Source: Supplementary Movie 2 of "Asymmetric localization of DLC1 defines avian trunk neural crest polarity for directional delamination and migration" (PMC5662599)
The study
The authors use a FRET biosensor in chick embryos and cultured neural tube explants to study RHOA, a small GTPase that regulates the cytoskeleton, in neural crest cells as they leave the neural tube and migrate.

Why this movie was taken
To follow RHOA activity in a live cell exposed to a guidance cue. A chick neural tube explant carrying the biosensor was cultured on fibronectin with beads soaked in SDF-1, a chemoattractant for these cells. One migrating cell is shown, with no other genetic treatment described. Pseudocolour is the FRET/CFP ratio, which reports RHOA activation; by the usual convention blue-purple is low and yellow-red high, but no colour key is visible in the frames checked. Confocal imaging, 38 s between images, 3990 s (66.5 min) stated in total. No clock is printed; the file has repeated frames, and a frame labelled "Front" and "Back" shows the same image as the first. The bar is unlabelled; the matching figure's is 50 µm. No bead is labelled.

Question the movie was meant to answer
Where in the cell is RHOA active, and how does this relate over time to the cell's shape and movement?

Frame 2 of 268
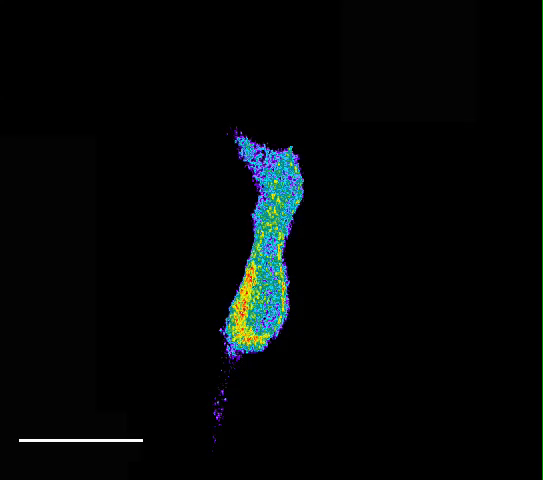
This is a trunk neural crest cell, a migratory cell that has left the neural tube explant and crawls on fibronectin by gripping it through integrins. In migrating cells generally, Rac-driven actin assembly pushes the front outward, while GTP-bound RHOA acts through ROCK to activate myosin II, and through formins to build actin filaments, so the cortex contracts and the rear is pulled in. RHOA can also be active at protruding edges, so its location has to be measured. The FRET/CFP ratio maps that activity while SDF-1, sensed through CXCR4 in these cells, offers a direction; no bead is identifiable, so the direction of the cue is unknown.

The cell is already elongated and polarised, about 90 µm long if the bar is 50 µm. One end spreads into a forked, lamella-like protrusion, probably the front; the other is a rounded body trailing a thin process, probably a retraction fibre still stuck to the fibronectin. RHOA activity is highest along the flanks and base of this rounded body, stronger on one flank, and lower in its interior and through most of the protrusion. That suits a contractile rear cortex, but one frame cannot show contraction or movement, and ratios in the faint tail and thin margins are unreliable.

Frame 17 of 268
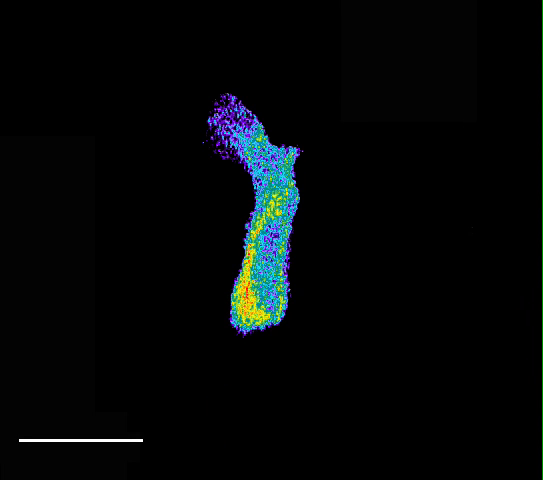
The cell is now clearly migrating: its rear moves forward as its front extends, which supports the earlier front and rear assignments. Over about 9.5 minutes the rear body draws in by roughly 9 µm. The trailing process breaks up within the first two minutes or so, and a speck at its far end stays in place for a few minutes before it fades, so the fibre was probably left stuck on the fibronectin rather than reeled in.

The front moves in bursts. It gains a little, hesitates, then throws out a broad lobe over the last two to three minutes, about 15 µm beyond its starting edge. One fork branch becomes this lobe while the other stays a short corner, so the cell is probably turning. Rac-driven actin assembly would be the usual engine, but it is not measured here.

RHOA stays most active along one rear flank and the base throughout the retraction, consistent with ROCK-myosin contraction pulling the rear in. A weaker active zone persists behind the protrusion. The new lobe reads low, although its thinness makes that ratio less certain.

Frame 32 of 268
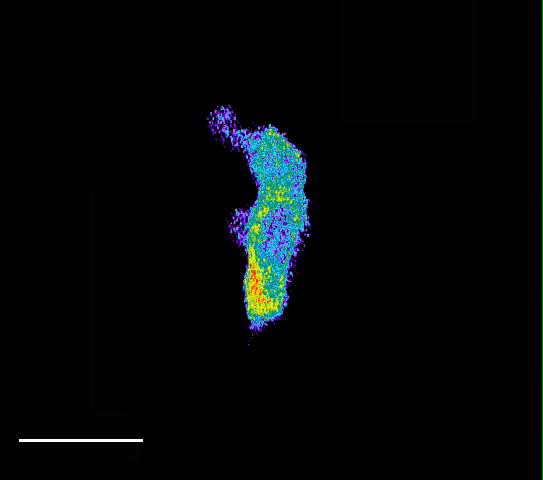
The front keeps probing but fails to hold new ground, while the rear continues to contract. Over roughly 9.5 minutes the leading lobe collapses to a thin strand, spreads again into a broad sheet, then narrows to a small necked tip, ending about 5 µm behind where it began. New adhesions on fibronectin probably do not mature enough to hold it. The earlier suggestion of a turn toward this lobe is therefore weakened: the gap between the fork branches fills and the corner rounds off, leaving a broader, blunter front. RHOA activity rises patchily at that corner before it smooths, perhaps reflecting local contraction.

The rear narrows and draws in by only 2 to 3 µm, again stretching a short tail that probably marks lingering adhesion. RHOA activity becomes concentrated in the flank and base there as the cell's middle widens, consistent with contraction pushing cytoplasm forward. In the last minute or two a low-ratio lobe emerges just ahead of this active flank; it may be a lateral lamella or a pressure-driven bleb, and its thinness makes the ratio uncertain.

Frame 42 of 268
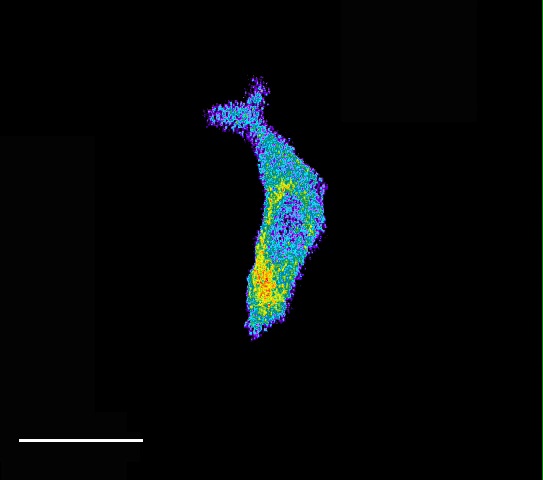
The front now gains ground, while the rear stays anchored and the cell stretches between them, from about 93 to 106 µm. Over about 6 minutes the thin leading strand fills out and its base thickens into a neck. From about halfway through, it sends out a second branch that reaches roughly 12 µm beyond the previous front. The older branch stays in place, so the cell is probably testing two directions again. Both branches remain low in RHOA activity, though they are thin.

The small side lobe is absorbed within about 75 seconds as the flank straightens, which argues against a stable lateral lamella and leaves a bleb or brief ruffle possible.

The low-ratio oval in the cell body, probably the nucleus, shifts forward about 5 µm, with a rim of higher activity along its front and one side. RHOA activity stays strongest behind it but recedes from the extreme base, which tapers without retracting. So high rear activity alone does not release the tail; persistent adhesion probably holds it.

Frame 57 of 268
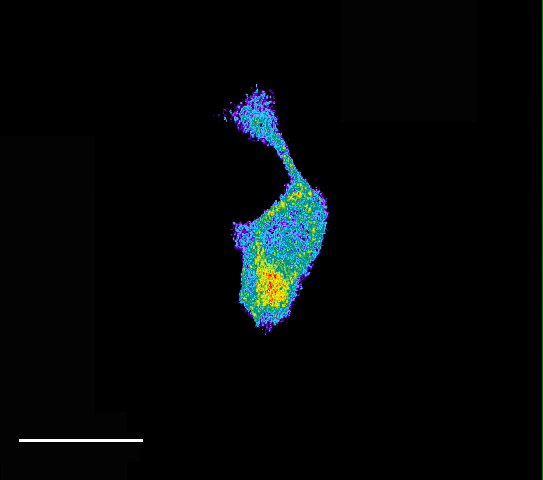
The cell gives up its forward stretch, partly regains it, and begins a second protrusion from its side, so its polarity is less settled. Over about 9.5 minutes both front branches withdraw, by about 12 µm at the furthest tip, in the first half. The process behind them thins to a narrow neck as the body shortens and broadens, probably because cytoplasm drains back into it. Over the last three or four minutes the tip fans open again and regains about 8 µm, which suggests it still grips the fibronectin. RHOA activity is moderate along the neck and its base, where contraction could aid the thinning, while the fan remains mostly low.

From about halfway, low-ratio lobes bulge from both flanks. The one on the less active flank reaches about 8 µm out and is withdrawn within a few minutes. On the formerly active flank several lobes form, and one persists as a pointed protrusion beside the probable nucleus, perhaps a competing front. The strongest activity now lies inside the rear body, away from that edge, but the patch itself shifts only about 3 µm and keeps its strength. So new lamella mainly grew outside the active zone, although the rim where the point emerges also reads lower as it forms. This broad patch also weakens the earlier "rear cortex" reading. The tail moves little, so rear activity again does not translate directly into retraction.

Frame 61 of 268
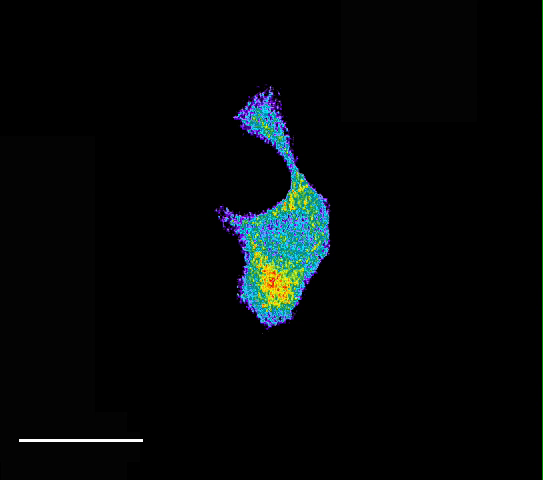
The cell now holds two competing protrusions at once while its rear stays put. Over about 2.5 minutes the pointed side protrusion lengthens for three steps into a thin horn, roughly 12 µm farther out, then begins to fade and slip back by about 3 µm, so its grip on the fibronectin is probably weak. The old front keeps its tip but narrows slightly into a triangle. Between them the edge bows into a smooth concave arc, the shape expected of a tense cortex strung between two attachments.

RHOA activity borders this arc, then gathers in the shoulder where the neck joins the body, placing possible contraction at the root of the old front. This gathering comes after the side protrusion has formed, so it cannot have started it. Both protrusions stay mostly low, with the horn too thin to read reliably. The large rear patch persists without retraction, further separating RHOA activity from immediate tail release.

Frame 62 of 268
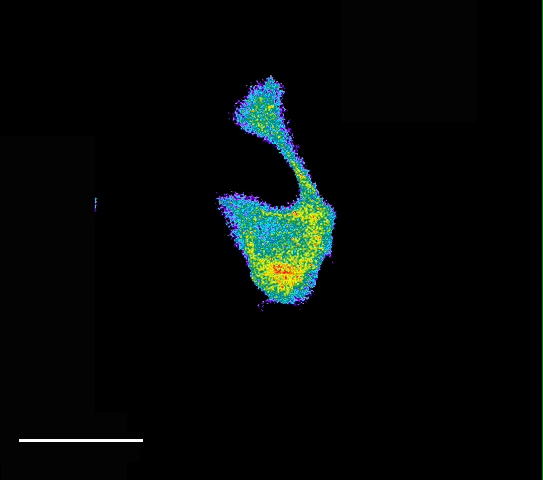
The rear finally lets go: its edge moves forward about 9 µm in this one step, leaving only a wisp behind, probably a retraction fibre. The low-ratio bulge on the rear flank disappears as the body rounds up. The strong RHOA patch came first and persisted before this retraction, so contraction may have loaded the rear until its fibronectin adhesions failed. That tempers the earlier separation of RHOA activity from tail release. The speed is doubtful, however: the outline changes nearly four times as much as in a usual step and the ratio rises by about 5% across the cell, so a pause or refocus in the recording may contribute.

RHOA activity is now a transverse band just inside the low-ratio rear margin, continuing up the flank opposite the side protrusion to the neck's base, around the probable nucleus. The gathering at the neck's base was already under way, but part of the gain along that flank may belong to the cell-wide rise.

The side horn broadens into a wedge, against my reading of weak grip, perhaps fed by cytoplasm squeezed from the rear. The old front also gains about 5 µm while its neck lengthens, so both protrusions remain in play. The fan reads higher too, but no more than the cell as a whole.

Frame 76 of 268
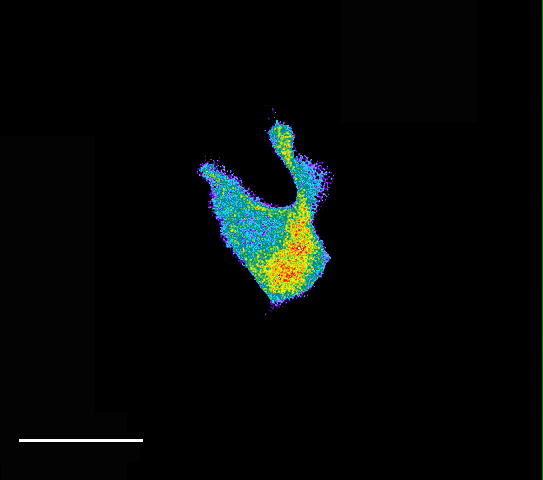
The cell abandons its old front and rebuilds polarity around the side protrusion, though the contest is not settled. Over nearly 9 minutes the old front's fan rounds into a knob and its tip withdraws about 18 µm, nearly half of that in the last 75 seconds or so, leaving a wisp like a retraction fibre; its adhesions probably failed after weakening gradually. The knob's RHOA activity climbs relative to the rest of the cell in the first five minutes, before most of the withdrawal, and stays raised as it collapses. That order fits local contraction helping to pull it in, though rounding also thickens the knob and could affect the reading.

The side protrusion first spreads sideways as a broad lobe, partly withdraws, then re-extends forward as a narrow tip. Meanwhile a new low-ratio lamella fans out from the neck's outer edge, just ahead of a pinched flank.

RHOA activity consolidates into a band from the rear along that flank to the neck's base, leaving the side-protrusion half low. This asymmetry could restrain one side while the other protrudes. The rear tapers but barely advances, so high activity again does not mean immediate release.

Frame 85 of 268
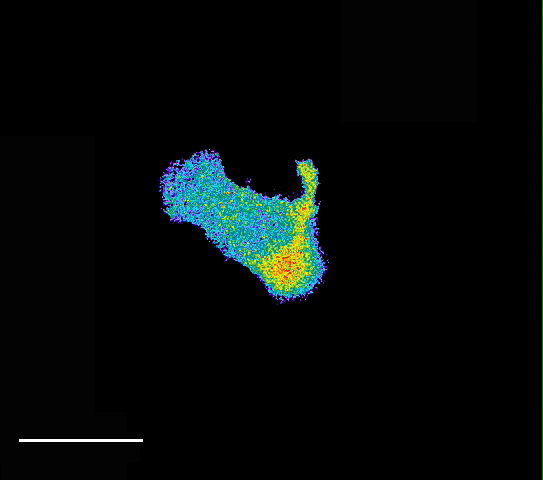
The side protrusion has become the dominant front, so the cell is turning by promoting one branch and dismantling the other. Over nearly 6 minutes its narrow tip widens into a lamella and advances about 16 µm, bringing a thin wisp behind its edge that may be a retraction fibre. The concave arc fills with low-ratio lamella early on, while the opposite flank bulges, mostly within one step, and later flattens, so the cell spreads broadly before narrowing toward one lobe. The small lamella beside the old neck is lost early.

The old front withdraws another 15 µm or so, mostly in the first half, then lingers as a stub whose RHOA activity rises well above the cell's average. ROCK-myosin contraction probably helps reel it in, making it a second rear.

The new front stays mostly low, apart from a small high patch that appears after the lobe spreads and fades as it extends again; it could be local RHOA signalling, although the lobe is thin there. The tail tip rounds off while the rear patch compacts, yet the rear advances only a few micrometres.

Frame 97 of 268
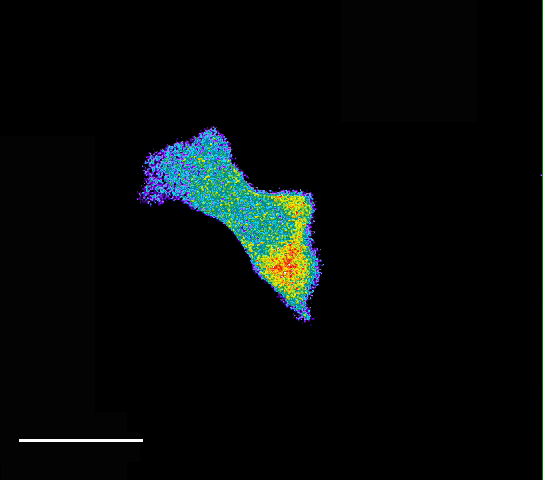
The cell finishes dismantling its old front and settles on a single axis, though the winning front is still unsteady. Over about 7.5 minutes the RHOA-active stub shortens by about 11 µm, nearly all of it in the first five minutes, until only a corner remains. RHOA activity persists in this corner and links back to the rear patch along the flank, which supports the "second rear" reading and fits local ROCK-myosin contraction.

The new front fans out, frays into thin spikes as its edge falls back, then re-extends as a rounded lobe and broadens, for a net gain of roughly 9 µm. The spikes are probably retraction fibres on persistent adhesions, giving fresh lamella a foothold. The front stays low in RHOA activity throughout.

The rear does not retract. Its tip reaches about 8 µm backward from halfway on, tapering to a low-ratio point. Simple anchorage would not move it outward, so this may be a small rear protrusion, or cytoplasm refilling a faint fibre. The patch ahead of it stays put and strengthens at the end, perhaps building tension for later release.

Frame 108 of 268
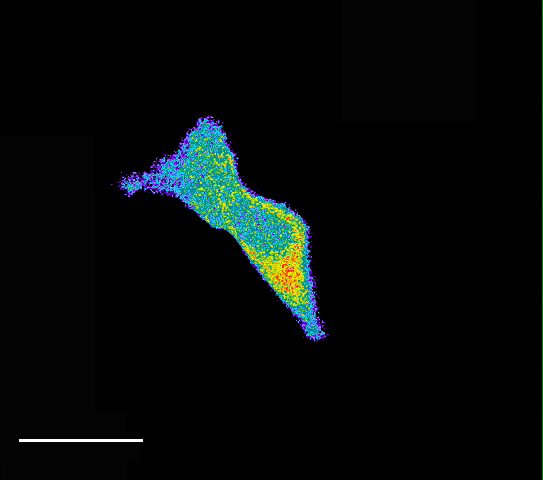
The cell stretches by roughly another 10 µm, held by adhesions at each end, rather than moving forward. Over about 7 minutes the front's lamella first pushes out some 11 µm, then pulls back from its outermost point, leaving a small knob on a thread that becomes almost invisible. The knob hardly moves, so it is probably gripping the fibronectin, and by the end cytoplasm or new lamella has refilled the thread. This supports the earlier idea that retraction fibres give fresh lamella a foothold. A second lobe first dips, then advances, mostly in the last step, for a net gain of about 5 µm. The front is forked again, so "settles on a single axis" was premature.

The old front's corner rounds away, leaving RHOA activity as a rim along that flank, joined to the rear patch and bordering the probable nucleus. The tail gradually reaches about 8 µm farther back and gains a small foot, making active rear protrusion more likely, though fibre refilling remains possible. Strong RHOA activity just ahead may tense the rear but does not release it. Both extending ends read low.

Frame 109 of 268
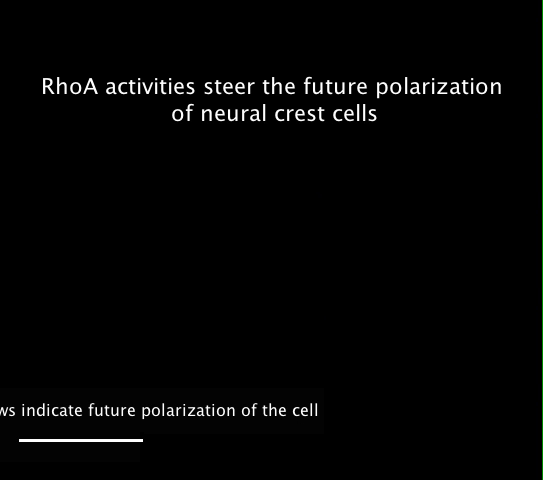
The cell is not shown at this moment, so no change in its shape or RHOA activity can be read. A caption instead gives the authors' interpretation, that RHOA activity steers the cell's future polarization, and says that arrows, its first letters cut off, will mark that direction. The cell may therefore be replayed with annotations.

What we saw partly supports this. RHOA activity gathered at the root of the old front before that front was abandoned, and the low-activity side protrusion took over. Local ROCK-myosin contraction could make one side harder to extend and leave the quieter side free for Rac-driven growth. But the side protrusion first emerged from beside a formerly active flank, and most of the gathering at the old front's root came after it had appeared. Nothing here perturbs RHOA, so the movie shows order, not cause.

The 107 images of the sequence just ended span about 67 minutes at 38 s each, close to the stated 66.5, so it probably covers the whole recording.

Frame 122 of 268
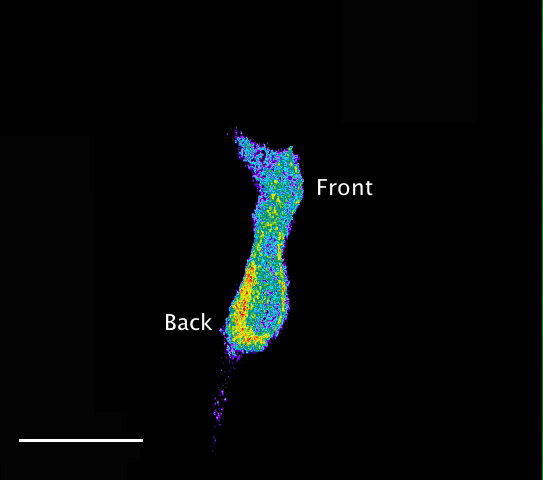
The cell is back at its starting state, because this is the first image replayed with annotations, so no new time has passed and nothing has changed biologically. The authors' labels put "Front" at the forked, low-ratio protrusion and "Back" at the rounded body trailing its thin process, which agrees with the assignments I had inferred. RHOA activity forms a U around the probable nucleus: strong along one rear flank and the base, and only a thin rim along the other flank.

That lopsidedness matters for the claim about steering. The side protrusion that eventually won seems to have come from the flank that is strongly active here, so this starting pattern alone does not forecast the turn. If RHOA does restrain protrusion through ROCK-myosin contraction, its activity should fall at that flank before the protrusion grows there, and build up near the old front before it collapses. The replay lets us check that order against the authors' arrows, though order alone would still not show cause.

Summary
This trunk neural crest cell crawls by extending lamellae over fibronectin while contracting and releasing its rear. Times assume one image per frame, 38 s apart, for the first run of the movie (about 67 min); the replay repeats it with labels. At first, RHOA activity lined the rear flanks and base, strongest on one flank, and the forked front read low. By about 25 min (frame 42) the front had stretched forward on a thin neck while the tail held. From about 30 min (frame 50) low-activity lobes grew outside the active flank, and by 33 min one had become a lasting side protrusion. RHOA activity then gathered at the neck of the old front (35 to 37 min). At 38 min (frame 62) the rear had moved up, and RHOA activity spanned the rear and the opposite flank. The old front collapsed, fastest from about 46 min, and was gone by 58 min as the side protrusion took over. By 60 min (frame 97) the cell had turned, and by 67 min it was stretching at both ends. ROCK-myosin contraction probably drove the retractions, but it was not measured.

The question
The movie answers this partly. Where RHOA is active is fairly clear: mainly in the rear, often as a patch inside the margin, and along one flank (frames 2, 42, 62, 97). Advancing fronts mostly read low, though thin margins are unreliable. The link over time is suggestive. RHOA activity gathered at the old front's neck and opposite flank before that front collapsed, while the side protrusion stayed low (frames 61 to 97). But the side protrusion had already emerged, so this relocation may reinforce a turn rather than start it. Strong rear activity preceded the release at frame 62, yet at other times it persisted without retraction. At that step the whole outline jumps and the ratio rises cell-wide, so a recording pause or refocus may exaggerate both the snap and the redistribution. One unperturbed cell, with no visible bead, shows order but neither cause nor response to SDF-1.

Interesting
First, the side favoured by RHOA activity changed between frames 42 and 67, but not as a simple switch. The rear patch stayed nearly fixed while new lamella grew outside it, and the rim fell only as the side protrusion emerged; the opposite flank rose later. I am confident of that order, less of its role. Optogenetic RHOA activation or inhibition on one flank, with Rac imaged alongside, would test whether relocating contractility turns the cell.

Second, the failing front acquired raised activity and shrank like a second rear (frames 62 to 97). Its ratio rose relative to the rest of the cell before most of the withdrawal, and rose further as it collapsed, which favours contraction dismantling the losing protrusion over a response to failed adhesions. Thickening of the rounded knob could contribute. High RHOA activity also preceded retractions in fibrosarcoma cells [PMC8942371]. I am moderately sure of the pattern. Imaging myosin and paxillin with the biosensor, and adding a ROCK inhibitor acutely, would separate these.

Third, late in the movie the tail reached backward despite strong activity just ahead of it (frames 91 to 108). It could be a true rear protrusion or a retraction fibre refilled with cytoplasm; I am unsure which. A membrane marker with labelled actin would distinguish them, and traction force microscopy would show whether the patch pulls on the tail.

